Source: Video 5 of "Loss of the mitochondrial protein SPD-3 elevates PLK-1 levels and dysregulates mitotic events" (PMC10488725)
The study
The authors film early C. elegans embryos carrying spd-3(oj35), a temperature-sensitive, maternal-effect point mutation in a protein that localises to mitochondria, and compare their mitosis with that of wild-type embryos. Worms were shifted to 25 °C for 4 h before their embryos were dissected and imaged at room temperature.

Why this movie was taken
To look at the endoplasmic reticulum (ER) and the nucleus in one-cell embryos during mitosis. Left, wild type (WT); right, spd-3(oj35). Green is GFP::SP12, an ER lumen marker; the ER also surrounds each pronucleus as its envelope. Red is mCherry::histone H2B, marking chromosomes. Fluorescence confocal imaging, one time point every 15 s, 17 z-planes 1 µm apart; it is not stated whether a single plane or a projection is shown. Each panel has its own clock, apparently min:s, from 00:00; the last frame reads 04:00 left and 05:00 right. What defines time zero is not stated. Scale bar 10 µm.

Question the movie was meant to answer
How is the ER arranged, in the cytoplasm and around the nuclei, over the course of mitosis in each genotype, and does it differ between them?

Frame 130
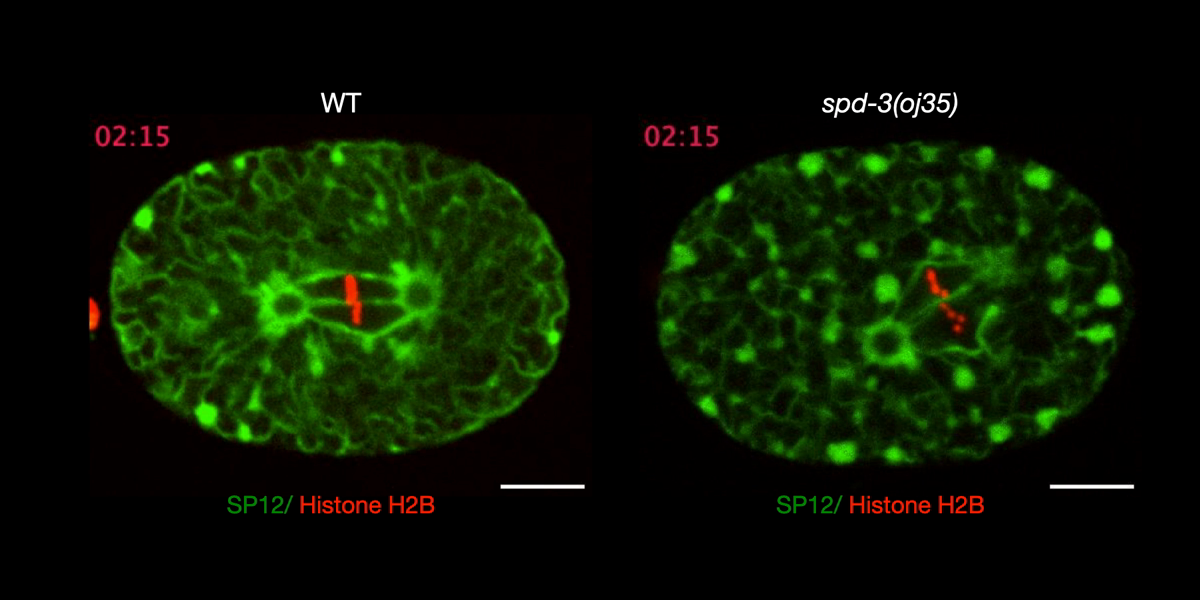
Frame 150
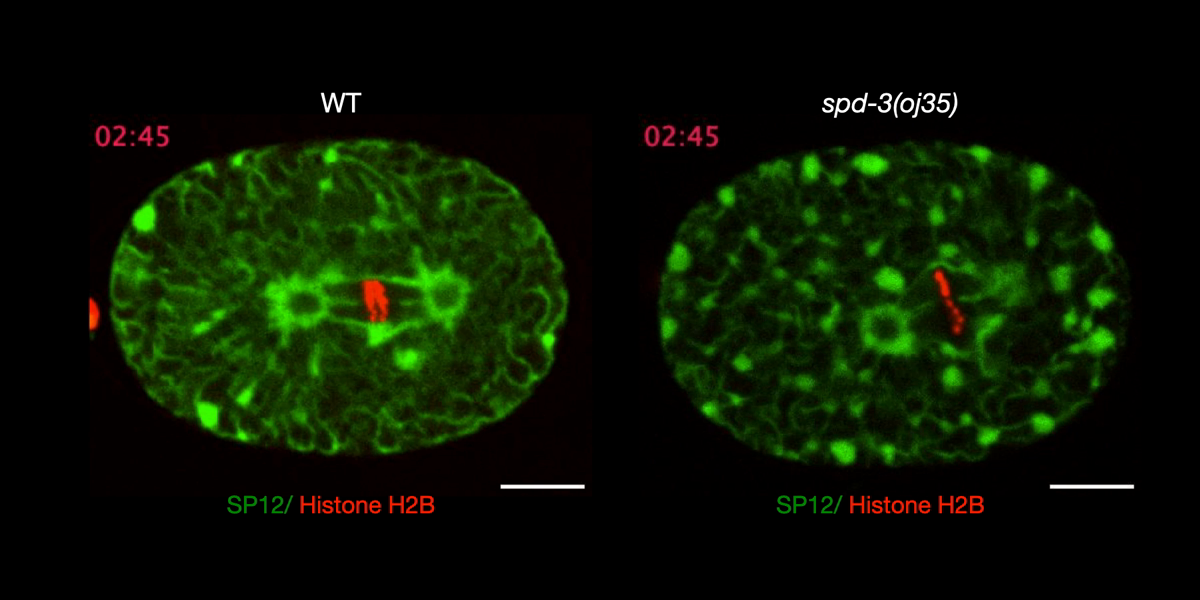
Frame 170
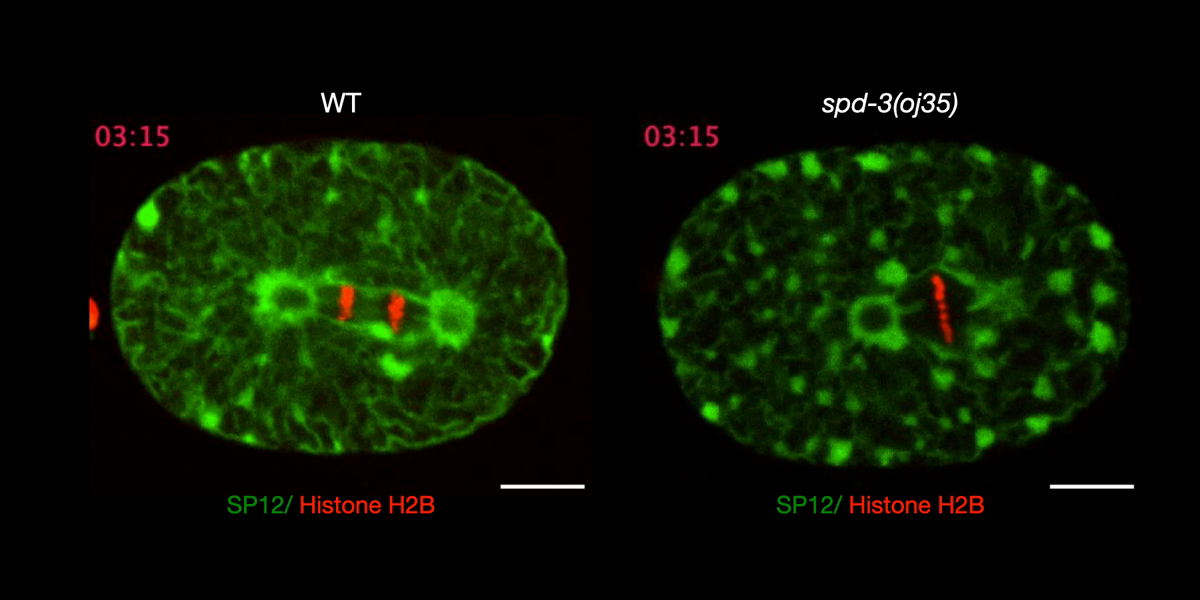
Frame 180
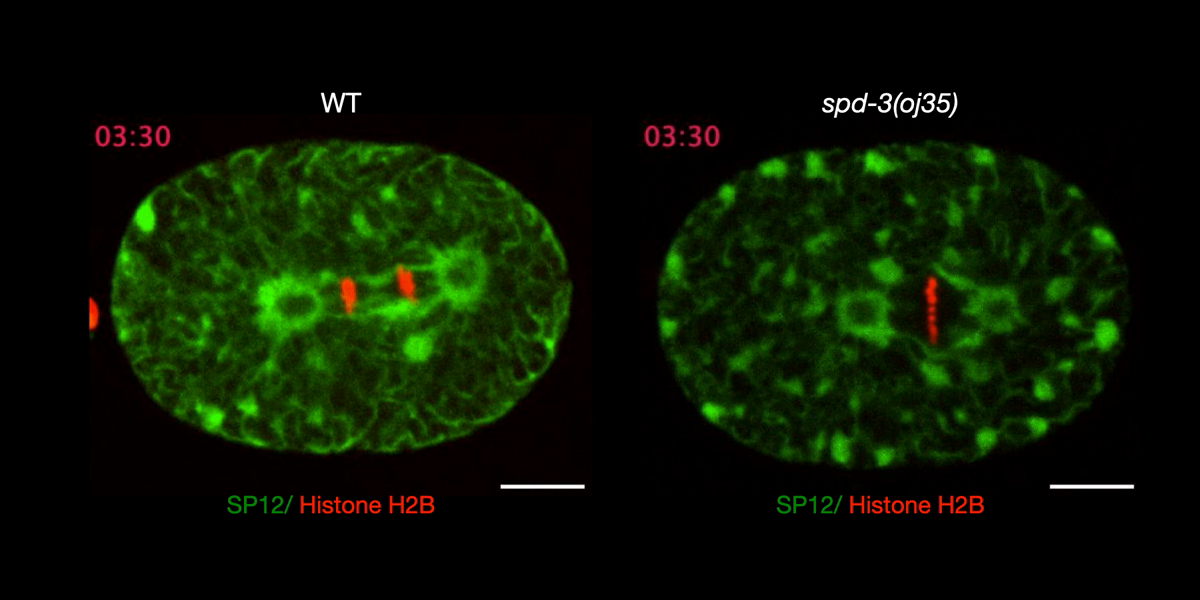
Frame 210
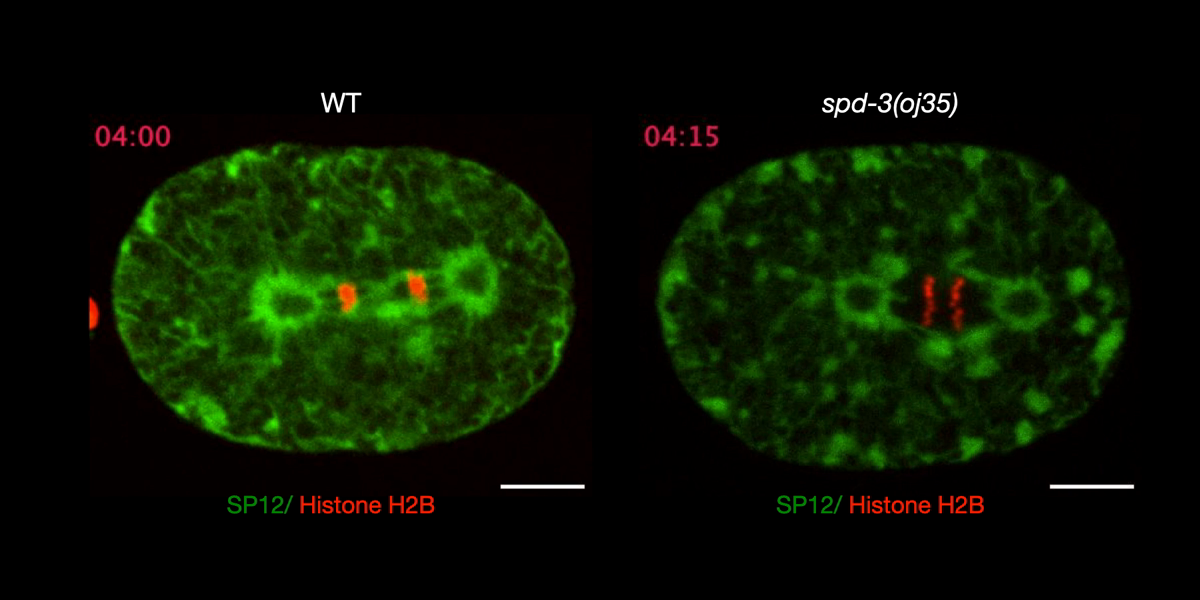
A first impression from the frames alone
The mutant opens its junctional membrane nearly on time but waits about three times longer before anaphase. Junctional SP12 signal falls away at the plate by 02:15 in wild type and by 02:30 in the mutant, yet sisters split about 30 s later in wild type and about 90 s later in the mutant. Scission normally follows alignment and closely precedes anaphase. Here the interval stretches, which suggests that scission depends on alignment or early mitotic kinase activity, and that the mutant delay lies downstream, in checkpoint silencing, APC/C activation or cohesin cleavage. Comparing intervals within each embryo avoids the undefined time zero.

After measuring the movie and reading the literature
Mutant's membrane opens early relative to chromosome separation
In spd-3 mutant worm embryos the membrane between the mother's and father's chromosomes opens well over a minute before the chromosomes separate, against about half a minute in normal embryos; the source paper already reports this longer lead, and the movies do not show an extra wait after the chromosomes line up.

What came out against the claim first: the first reader placed the mutant's delay after chromosome alignment. In 3 of 3 pairs of embryos the time from a common plate to sister separation is not clearly longer in the mutant. No z-stack was available, NEBD could not be dated from the pixels, and cause was not tested.

In the one-cell embryo the two parental chromosome sets meet on one plate while a double sheet of envelope still separates them. The sheet opens locally (scission), then the sisters part. The timing seen by the first reader is real. In wild type the SP12 peak at the plate falls from about 200 to 20 at 02:15 and 7 at 02:30 while the membrane beside the plate stays bright; sisters widen at 02:45 and are apart at 03:00. In the mutant the signal falls from 98 at 02:00 to 19 at 02:30, and sisters are apart only at 04:00. The intervals are 30-45 s and 90 s, so two to three times, with a frame of error at each end. The nucleoporin movie agrees: about 30 s and, by eye, 75 s. That is 2 of 2 mutants against 2 of 2 wild types.

The interval is longer for a different reason from the one proposed. The wild-type plate is compact by 01:00-01:15 and waits 60-75 s for the gap; the mutant plate is compact at 02:15 and the gap comes 15 s later. Plate to clear separation is then 105-120 s and about 105 s. In the lamin movie it is 105-120 s in both, and V6 shows no clear excess. In that lamin movie wild-type lamina surrounds the plate, whereas mutant lamina has nearly gone before the sets join. So the simplest reading is slow congression, with scission no longer waiting on lamina. This is an inference from few embryos in single planes, and a tilted mutant spindle could hide membrane elsewhere. Checkpoint removal did not shorten NEBD-to-anaphase, so a checkpoint-independent delay is not excluded.

The source paper already reports the finding: scission about 50 s before anaphase in the mutant and under 3 s in controls, with Fig 4E,F plotting scission. Relative to NEBD, mutant scission is late (228 against 179 s), not on time. Earlier work gives about 30 s in controls and ties scission to alignment and lamina loss; the two control embryos here agree with that value better than with 'less than 3 s'.

The finding is real, already in print, and its downstream-delay reading is not supported.

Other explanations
1. Delay downstream of alignment (first reader). For: NEBD-to-anaphase is long and not shortened by mdf-2 or san-1 RNAi, so checkpoint-independent delay is possible. Against: plate-to-split not longer in 3 of 3 pairs. 0.15.
2. Late finishing of congression counted as post-plate wait: after the gap the V5 mutant plate still rotates (28 degrees at 02:30, 2-3 at 03:30-03:45) and V6 has a stray chromosome near the plate to about 03:15-03:30. A variant of the best explanation. 0.2.
3. Single-plane artefact: mutant spindle is tilted and its right centrosome out of focus until about 03:15, so membrane may persist at other depths. Against: local gap with flanking membrane in focus, and V6 agrees. Not testable without z-stacks. 0.1.
4. Scission simply premature. Against: from NEBD it is later in the mutant (228 vs 179 s). It is early only relative to plate and anaphase.
5. Chance between two embryos. Against: V6 and the paper's n = 8 per genotype. 0.05.

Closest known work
PMC10488725 (source, opened): same mutant and same result, scission about 50 s before anaphase against under 3 s in control. Left over: within-embryo control lead is 30-45 s in 2 of 2 embryos, and plate-to-split is not clearly longer in 3 of 3 pairs, which the passages I read do not state.
PMC8956289 (Velez-Aguilera 2022, opened, passages): control scission about 30 s before anaphase, right after alignment; needs alignment, lamina depolymerisation and spindle elongation, citing Rahman 2015. Same rule; the passages read do not treat spd-3.
PMC7544505 (Velez-Aguilera 2020, title and abstract only): PLK-1 phosphorylates lamin to let the parental genomes merge.
PMC2991249, PMC3411242 (cyclin B3, abstracts only): anaphase timing in C. elegans, no scission in the abstract.

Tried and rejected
Automated junction profile at the chromosome centroid in the V6 mutant: unreliable, since it gave 5-8 at 02:15-02:30 while membrane was visible by eye, so V6 mutant was scored by eye. V6 mutant plate length never reaches a plateau before anaphase (81 px at 03:00, 73 at 03:30, 57 at 04:00), so its plate onset depends on the criterion: contact gives 75-90 s to split, a compact plate gives less, which is further against a post-plate wait. Nucleoplasmic histone loss to date NEBD: segmentation failed in the mutant. Early rows of a check (before about 00:30 in WT and 02:00 in mutant) are not junction measurements. A single rule of scission at a fixed short delay after alignment: rejected, since the delay differs (60-75 s WT, about 15 s mutant in V5). The checkpoint movie (file V3) was viewed as a sheet and not measured; V2 only checked for frame changes.

